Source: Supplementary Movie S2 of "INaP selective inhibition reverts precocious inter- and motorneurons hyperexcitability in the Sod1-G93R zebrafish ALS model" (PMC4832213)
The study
The authors compare zebrafish over-expressing G93R mutant Sod1 (mSod1) or wild-type Sod1 (wtSod1) with non-transgenic controls, looking at behaviour, motor nerves, neuromuscular junctions, muscle and the electrical activity of spinal neurons, from embryo to adult.

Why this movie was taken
It is one of two movies (S1 and S2) cited for spontaneous tail coiling at 20 hours post-fertilization, a stage when the trunk contracts without any stimulus. Embryos were removed from the chorion, checked for lack of a response to gentle touch, and filmed in fish water at room temperature through a stereomicroscope (45 frames/s; 5-minute recordings). The frames show one embryo in a single greyscale panel, with no fluorescent marker, label, clock or scale bar. The genotype is not given in the caption; from the movie order it may be mSod1, with S1 as the control, but this is unsure. The playback speed is also unknown.

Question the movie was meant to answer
How does the embryo's trunk move spontaneously at this stage: how often, with how many bends before it rests, and towards which side?

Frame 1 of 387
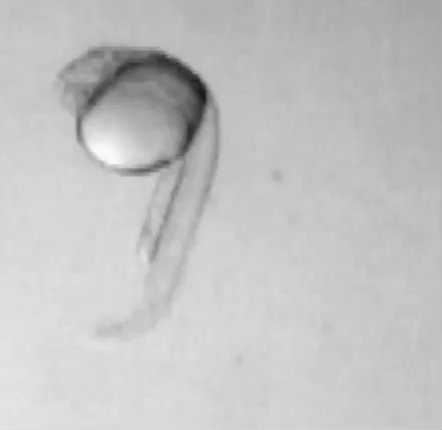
This embryo carries one of the first motor circuits a zebrafish builds: spinal neurons driving the segmented muscle blocks (myotomes) along each side of the trunk. From other work, pacemaker-like interneurons in the rostral cord at this age depolarise rhythmically, helped by persistent sodium current. Gap junctions spread each burst to the motor neurons of the same side, whose acetylcholine makes that side's myotomes shorten and coil the tail. Crossed glycinergic signals help keep the other side quiet. Neither touch nor the brain is needed, so counting coils, bends per episode and side reads out this young network's excitability and left-right coordination. If mutant Sod1 alters them, the change would long precede adult paralysis. This embryo's genotype is not certain, and one movie cannot settle that.

At the moment the trunk is probably at rest or nearly so. The embryo lies roughly on its side, its head wrapped over the large yolk ball, and the trunk runs almost straight alongside the narrow yolk extension, with no myotome region visibly folded. The tail tip curves ventrally, which may simply be the normal posture of a tail still straightening at this stage; a single frame cannot exclude the start or end of a weak bend.

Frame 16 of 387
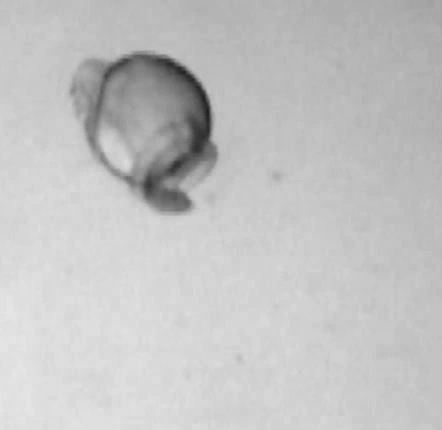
The spinal network fires its first coil of the movie, and the myotomes along one flank contract strongly enough to fold nearly the whole trunk. The embryo holds its posture for about the first eight frames, which supports rest and makes the ventral tail curve a resting shape. The head and anterior trunk then roll over the yolk, the trunk folds beside the yolk extension while the tail still trails, and finally the tail tucks against the yolk. The main fold takes only about four frames, fitting one synchronised burst recruiting many motor neurons on the same side, probably through gap junctions. The anterior lead hints at a rostral start, though the body's roll could exaggerate it.

The yolk is passively squeezed and turned by the muscle's pull. Because the embryo lay on its side, the bend runs largely out of the viewing plane, so left or right cannot be assigned. Relaxation has not yet been seen, so this is one bend, still in progress or at its peak.

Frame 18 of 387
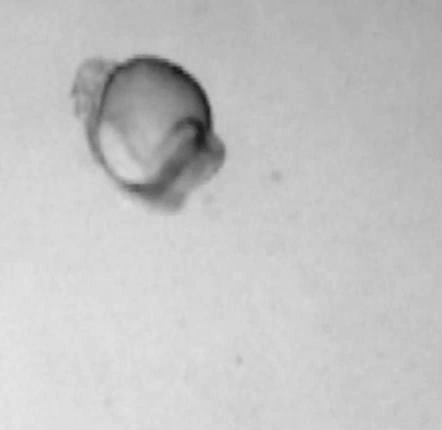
The embryo is still in its first coil, near the peak, and the contracted flank has not let the trunk go. The body stays folded against the yolk and changes shape only modestly: the fold projecting beyond the yolk draws in and flattens, while the neighbouring fold at the yolk's side bulges further out and a sharp crease forms where it meets the yolk. The yolk and the rest of the body barely shift, so the fast whole-body roll of the first phase has slowed and the movement is now mostly local to the trunk and tail.

This could be the last tightening, as more caudal myotomes keep shortening, or the first slackening, with the stretched opposite flank and stiff notochord springing the trunk back. A slight roll could also change how the folds look, so I cannot choose between them. There is no sign of a bend to the other side, so the count stays at one.

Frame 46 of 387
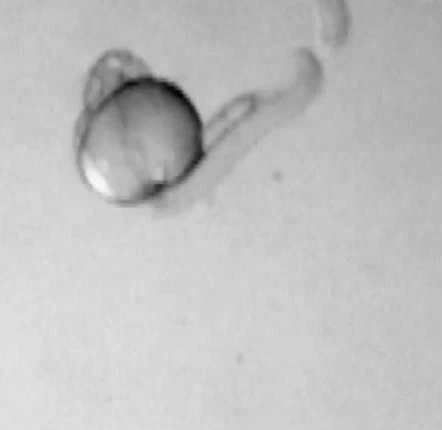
The motor burst has ended and the embryo is uncoiling, so the change at frame 18 was probably the first slackening rather than a last tightening. The trunk beside the yolk straightens first and the yolk extension reappears, while the tail stays folded and swings out last. This takes more than twenty frames, against only a few for the fold, as expected if motor drive stops, calcium is pumped back into the myotomes' stores, and the elastic notochord and stretched opposite flank restore the shape.

After the trunk nearly pauses for about ten frames with the tail still hooked, the head and yolk abruptly roll back and the tail is flung out within one frame step. That is much faster than the slow recoil before it, so a new contraction may be starting, though release of a last twist could look similar. What looks like a neighbour's tail arrives close by, and this embryo's tail tip swings out near it; contact might add a push. No opposite fold appears, so the count remains one coil, with a second perhaps beginning.

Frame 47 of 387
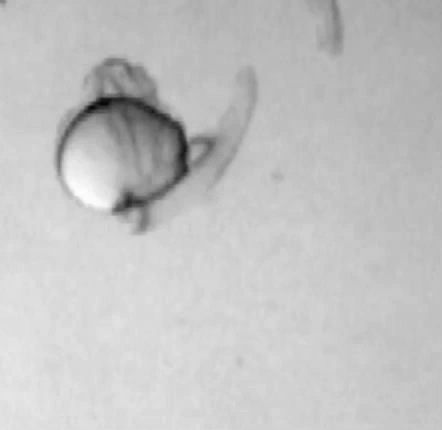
The myotomes appear to be contracting again. Within one frame step the head swings over the yolk, the trunk bends sharply beside the yolk extension, which now looks short and end-on, and the tail sweeps toward the head. The yolk is dragged along and flattened on the trunk side. Passive uncoiling took more than twenty frames, so this speed fits a fresh burst of motor neuron drive, of which the quick roll at frame 46 was probably the start; dropped frames could exaggerate it.

A push from the neighbour's tail could not easily fold the trunk this way, and touch is unlikely to have triggered it, since these embryos were screened as touch-insensitive. The count is probably two bends with almost no rest between them. The second burst may come from the opposite side's circuit or the same one; the body's roll hides which. Either would suggest a network quickly ready to fire again.

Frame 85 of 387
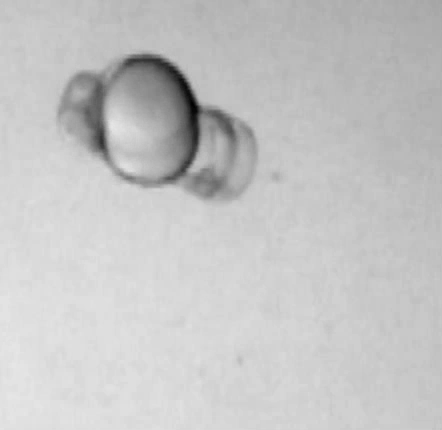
The spinal circuit has finished its second burst and fired again, so the count is now probably three bends. After frame 47 the myotomes relax: the trunk unfolds behind the yolk over roughly twenty frames and the tail extends, much the same slow recovery as after the first coil. That supports reading frame 47 as an active contraction. The head and trunk then hold almost still for several frames while the tail is still swinging out, probably while the pacemaker cells recover and depolarise toward their next burst.

Within about four frames the head swings round, the yolk is dragged and rolled, and the trunk folds back beside it. By the current frame the fold stands further off the yolk, which has regained a smooth oval outline, so drive is probably already falling. The body rolls into a different view from frame 47, which might mean the other flank contracted, but side remains unproven. The neighbour's tail appears to touch the head in the frames just before this bend, so contact cannot be excluded as a trigger. However, the bend follows the last by about 29 frames, close to the earlier interval of about 35, and these embryos were screened as touch-insensitive.

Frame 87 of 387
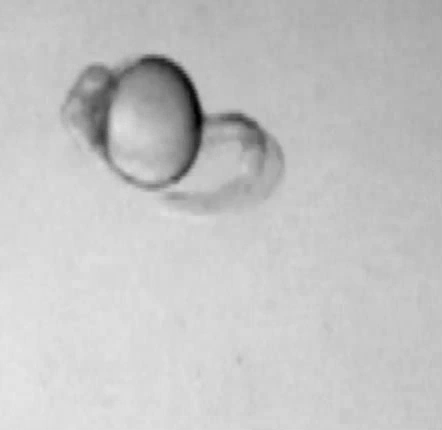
The third coil is opening, which supports the earlier view that motor drive was already falling. The contracted myotomes have let the compact fold widen into a broad loop: the trunk nearest the yolk now extends away from it, while the tail still curves back with its tip close to the yolk's edge. This repeats the rostral-to-caudal recovery order of the first coil, as expected if the anterior segments slacken first or are simply straightened first by the stiff notochord. The head and yolk turn only slightly.

Nearly all the opening falls within one frame step, after which the posture barely changes. Earlier relaxations took about twenty frames, so the opposite flank might have helped pull the trunk open. However, the abrupt halt and a frame with a brightness break make skipped frames at least as likely, so this speed should not be read as physiology. The trunk has not bent beyond straight, and the count stays at probably three.

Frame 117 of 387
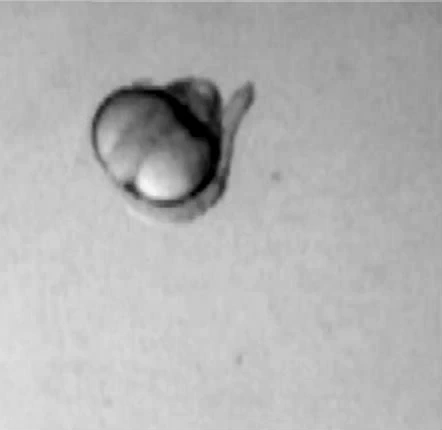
The third burst is over: the myotomes relax fully, the network stays quiet for a short while, then it fires again, making this probably the fourth bend. The trunk beside the yolk extension straightens first and the tail swings out last, over about fifteen frames. This gradual recovery favours passive elastic recoil over a pull from the opposite flank, and supports treating the sudden opening at frame 87 as skipped frames.

The embryo then lies extended and almost still for about ten frames, probably while pacemaker cells recover toward threshold. Within five frames or fewer, the trunk wraps around the yolk and brings the tail tip beside the head. The yolk rolls and looks creased into two lobes, as if squeezed by the shortening muscle. So extensive a coil suggests that segments along most of the trunk were recruited nearly together. The neighbour's tail stayed clear of the body during the pause, making contact a less likely trigger. The roll still hides which side contracted.

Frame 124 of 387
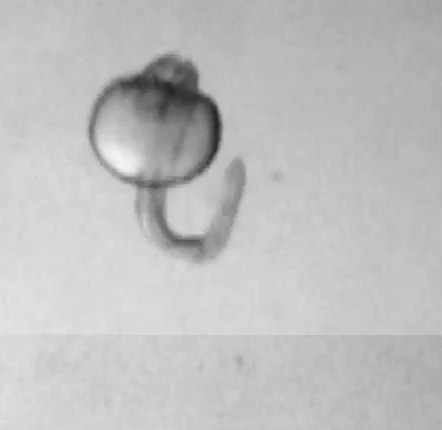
The fourth burst reaches its peak and its drive then falls away, leaving the embryo partway through uncoiling. At first the myotomes are still tightening: over one or two frames the tail is drawn from just beside the head to lie against it. The coil holds briefly, then the trunk lifts off the yolk and opens into a U. The part nearest the yolk straightens first while the tail stays hooked, the same order as in earlier relaxations. The yolk rounds up and its deep crease fades, supporting the idea that the muscle was squeezing it, although the body also rolls.

Most of the opening takes about five frames, faster than before. Elastic recoil from so tight a coil could explain this, but brightness breaks suggest skipped or blended frames. The bend now lies closer to the viewing plane, so its concave flank is probably the one that contracted; without knowing whether back or belly faces us, left or right stays open. The trunk has not crossed to the other side, so the count remains probably four.

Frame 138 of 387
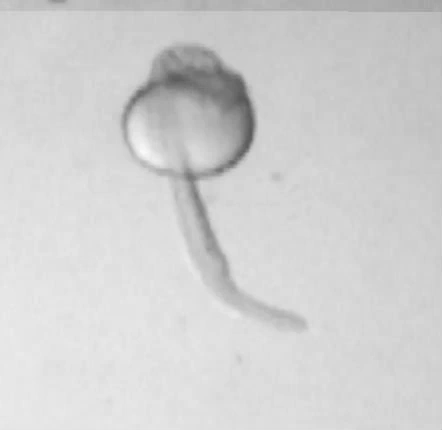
The fourth coil is relaxing, and the motor drive to the shortened myotomes has probably stopped. The U opens steadily into a shallow curve: the trunk near the yolk is already nearly straight, and the remaining bend flattens as the tail swings outward. The swing is fastest in the first five frames and then slows, as expected of passive recoil, where the elastic force of the notochord and stretched flank fades as the body nears its resting shape while water drags on it. The trunk stops short of straight and never crosses over, so nothing yet suggests that the opposite side's circuit fired.

Late in the uncoiling, the head and yolk turn about the body axis, and the head looks broader from the new angle. This could be the embryo settling as its twist is released, but a similar roll at frame 46 opened a bend, so it may equally be the start of the next contraction. No new fold has appeared, and the count stays at probably four. The remaining tail curve may be partly resting shape.

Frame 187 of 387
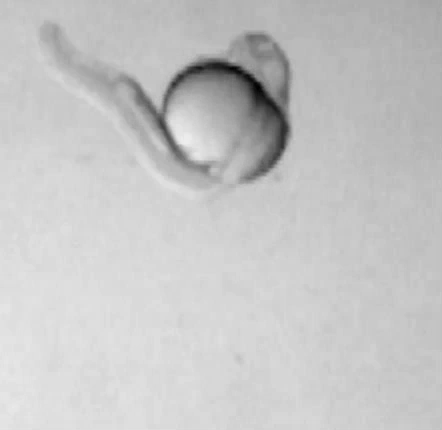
The spinal circuit fires twice more, so the count is now probably six bends. The trunk goes from nearly straight to folded beside the yolk extension within about two frames, following directly on the turn seen at frame 138. The myotomes then let the trunk extend within about fourteen frames, and after only about three frames of rest the body folds again within about four more. Such closely spaced bursts suggest a network that regains excitability quickly, though skipped frames make the timing uncertain.

The sixth coil relaxes more slowly, over about twenty frames, with the proximal trunk straightening while the tail is still hooked, which again looks like passive recoil. The last two frames are different: the head and yolk turn quickly and the tail is flung out, the same abrupt movement that opened the second bend, so a seventh contraction is probably starting before the sixth has fully relaxed. The yolk stays creased well into the unfolding, so muscle squeezing alone probably does not explain the crease; its shape and viewing angle may contribute.

The bends could be alternating flanks or one flank repeating, because the body turns markedly between them and hides the side. A neighbour's tail lies near the embryo through the fifth bend and the start of the sixth without touching it.

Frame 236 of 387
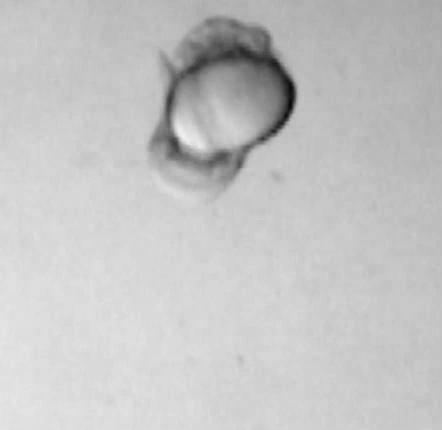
The spinal circuit completes its seventh bend and probably fires twice more, bringing the count to about nine. The roll seen at frame 187 was the opening of the seventh: within about four frames the myotomes fold the trunk, with the tail tip beside the head. They slacken into a U with the tail still hooked to one side. In a single frame step the body then rolls and the tail whips across to the other side, passing through a nearly straight posture without resting there, and the trunk wraps around the yolk in the eighth bend. That pairing suggests a second burst arriving before the first bend had fully relaxed. The trunk then straightens from the yolk outward, rests for about five frames, and folds rapidly again, now holding the tail tip beside the head.

These bends add a hint about side: viewed head-up, the tail passes the yolk on one side in the seventh bend, the other in the eighth, and the first side again now. Alternating flanks would fit crossed pathways coordinating left and right. However, the yolk extension lies on opposite sides of the trunk as successive bends begin, so the embryo shows us opposite flanks, and this roll alone could reverse the apparent side. The neighbour stays well clear when visible, making contact an unlikely trigger.

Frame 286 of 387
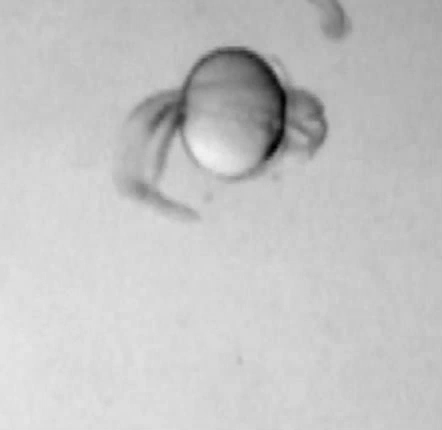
The ninth burst ends and the spinal circuit probably fires twice more, bringing the count to about eleven bends. The myotomes relax in the familiar order: within eight frames the proximal trunk is straight while the tail is still hooked, and eight or nine frames later the whole body is extended. A fresh burst then folds the trunk tightly against the yolk within about five frames. This tenth coil stays tight for about six frames, so muscle force is probably held briefly, and then opens over about ten more with the tail extending last. After only about three frames of rest the trunk folds again within about five. By the current frame this eleventh bend is already opening, because the compact fold has just loosened and the tail has swung away from the trunk.

The last three bends begin roughly 25 frames apart, as expected of pacemaker cells recharging between bursts, though skipped frames and unknown playback speed prevent giving a rate. The tenth fold points largely out of view and the head has turned by the eleventh, so neither confirms the alternation suggested earlier. The neighbour's tail reappears but stays clear of this embryo, so spontaneous firing remains the likelier cause.

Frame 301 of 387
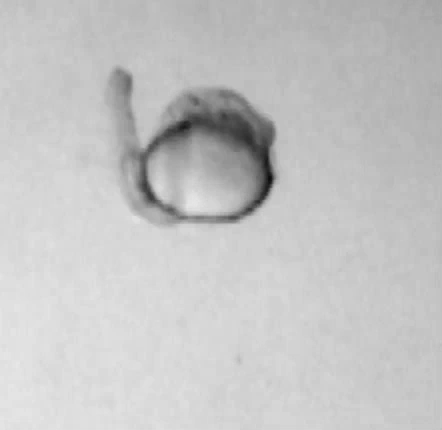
The eleventh coil finishes opening. The relaxing myotomes let the tail swing out to its resting ventral curve within about three frames, the fastest recovery so far, perhaps because this bend was held only briefly. The embryo then lies almost still for about seven frames, probably while the pacemaker interneurons depolarise back toward threshold.

The circuit then fires again, bringing the count to about twelve bends. Within five frames or fewer the head and yolk roll, the trunk foreshortens, and the myotomes wrap it around the yolk, with the tail tip raised beside the head. This again suggests that segments along most of the trunk are recruited nearly together. The yolk already shows a slight waist at rest, which deepens into two lobes as the trunk folds, so squeezing probably exaggerates an existing shape.

The neighbour's tail sweeps close by during the pause but leaves before the bend, without visible contact, so touch remains an unlikely trigger. The roll still prevents assigning a side.

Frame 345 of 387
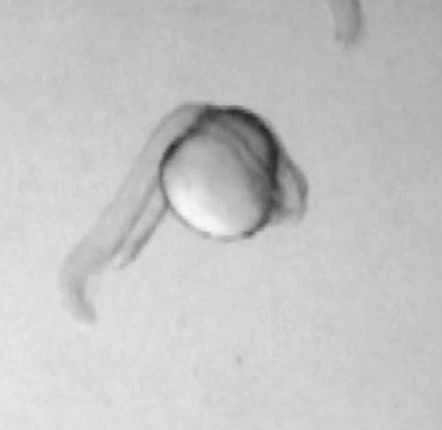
The twelfth burst tightens a little further and ends, and the spinal circuit then fires once more, bringing the count to about thirteen bends. The shortening myotomes first draw the tail from standing off the yolk to lie beside the head. Within about eight frames of the release the proximal trunk has straightened while the tail stays hooked, and the tail extends over the next six or seven, again as expected of relaxation with elastic recoil.

The embryo rests extended for about five frames, then folds again within about four as the head and yolk roll. This bend begins about 28 frames after the last, supporting a repeating cycle of pacemaker recovery and firing. The anterior trunk humps beside the yolk while the tail still trails, as in the first coil. No neighbour was visible near the embryo around its onset, which favours spontaneous drive.

The thirteenth coil stays tight for about six frames and opens over about nine, ending nearly straight with the yolk extension in profile and the tail curved ventrally. The fold pointed largely toward or away from the viewer, so alternation between flanks remains unproven.

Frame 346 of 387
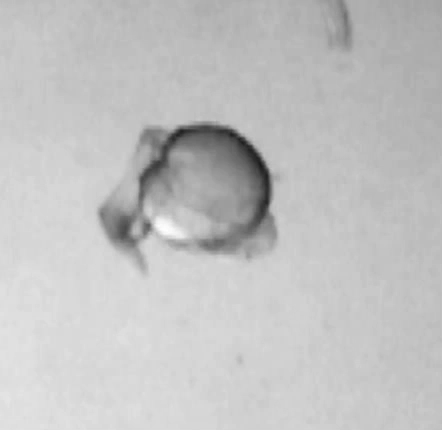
The myotomes are probably contracting again, as the spinal circuit starts what would be the fourteenth bend. Within one frame step the trunk goes from nearly straight to sharply foreshortened beside the yolk, the yolk extension now looks short and almost end-on, and the head and yolk roll together. Passive uncoiling has been slower than this and ends in extension, so elastic recoil cannot easily explain it. Skipped frames probably exaggerate the speed, as at frame 47, and the burst follows the thirteenth relaxation with little or no visible rest.

The tail tip still trails away from the yolk while the trunk is already bent, so the coil is probably early, and this again hints that anterior segments lead. The smooth yolk now shows a waist near the trunk, from muscle squeezing, the new viewing angle, or both. The neighbour's tail also shifts but stays well clear, favouring spontaneous drive over touch. The roll again hides the contracting side.

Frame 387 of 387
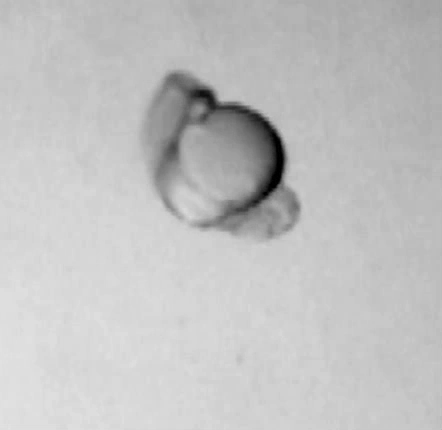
The fourteenth burst runs its course, and after the longest full rest of the movie the spinal circuit fires again, bringing the count to about fifteen bends. The tail tucks in beside the foreshortened trunk within seven frames, confirming that frame 346 was an early contraction. The myotomes then relax: a few frames later the proximal trunk is straight with the tail still hooked, and soon the whole body is extended.

The embryo hardly moves for about twelve frames, probably while pacemaker interneurons recover. The trunk then foreshortens and the yolk rolls while the tail still trails, again hinting at an anterior lead, before the body ends tightly folded against the yolk. No neighbour is visible around this onset, favouring spontaneous drive.

Across the movie the network fires repeatedly, with bends beginning 19 to 38 frames apart (about 26 on average) and rests that range from none to about twelve frames. The body's roll leaves side and alternation unproven, and this embryo alone, of uncertain genotype and playback speed, cannot show whether mutant Sod1 raises excitability.

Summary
From other work, pacemaker interneurons in the young spinal cord depolarise rhythmically through persistent sodium current (PMC3525839), electrically coupled cells drive motor neurons of the same side (PMC4179717), and acetylcholine makes that flank's myotomes shorten. This movie shows only the muscle output. The embryo starts at rest (frame 1), first coils by frame 16 and uncoils over more than twenty frames. The circuit then fires repeatedly, giving about fifteen bends by frame 387. Each fold takes only about two to five frames, as expected of near-synchronous recruitment along the trunk. Opening is usually slower, from about ten to more than twenty frames (once only about four, frames 286–301), with the trunk near the yolk straightening before the tail, which fits falling motor drive and elastic recoil. Some bends follow others almost without rest (frames 46–47, 187, the eighth bend between 187 and 236, and 345–346). Others follow quiet pauses of about five to twelve frames (before frames 117, 236, 286, 301, 345 and, longest, 387), probably while pacemaker cells recover. The neighbour's tail appears to touch the head only just before the third bend (frame 85), so most bends are probably spontaneous.

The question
The movie answers this partly. Frequency is best supported: about fifteen bends in 387 frames, beginning 19–38 frames apart (mean about 26). At 45 frames/s this would be about 1.7 bends per second, above the 0.1–1 Hz reported for spontaneous spinal activity (PMC3525839). About 58 frames merely repeat the one before and some steps look skipped, so no real-time rate is safe. Bends per episode are less clear: some are separated by full rests (frames 85–117, 286–301, 301–345, 346–387), while others run together (frames 16–47, 187–236, 345–346). Side is not answered. The tail curls to opposite sides of the head-up body in the third and fourth bends and in the seventh to ninth, which hints at alternation. However, the embryo rolls and shows us opposite flanks between bends, which could reverse the apparent side. The thirteenth and fourteenth folds start from the same resting flank and look alike, but the outline cannot tell a bend toward us from one away.

The companion movie S1 shows one embryo making about five bends in 801 frames, with most rests near two hundred frames. Its folds and recoveries take about as many frames as here, so if both play at the same rate, this embryo coils about six times as often. That would fit a more excitable circuit if this is the mSod1 embryo, but genotype is uncertain and each movie shows a single animal.

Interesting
1. Some bursts begin before the previous bend has fully relaxed, notably the seventh and eighth (frames 187–236), where the tail whips from one side to the other. This could mean crossed excitation or short refractoriness. In other work, new glutamatergic inputs give rise to double coils and blocking glycine may give multiple coils (PMC4179717). Confidence is moderate for the pairing, low for the cause. Calcium imaging of both sides of the cord, with glutamate receptor blockade, would test it.

2. The anterior trunk seems to bend while the tail still trails (frames 16, 346, 387, and within 236–286 and 301–345). This could reflect rostral pacemakers leading, or the stiffer body of the older segments. Confidence is low to moderate, given roll and skipped frames. High-speed dorsal filming of head-restrained embryos, with paired ventral root recordings and rostral cord lesions, would separate them.

3. Repeated coils leave the embryo turned: its head lies to one side of the yolk at frame 1 and on nearly the opposite side by frames 286 and 387, most of the turn coming during the fourth and fifth bends. Unequal left and right drive could cause net turning, but so could the yolk rolling on the dish. Confidence is high for the turning, low for the cause. Tracking many dechorionated embryos with left and right identified would test whether turning follows side bias.

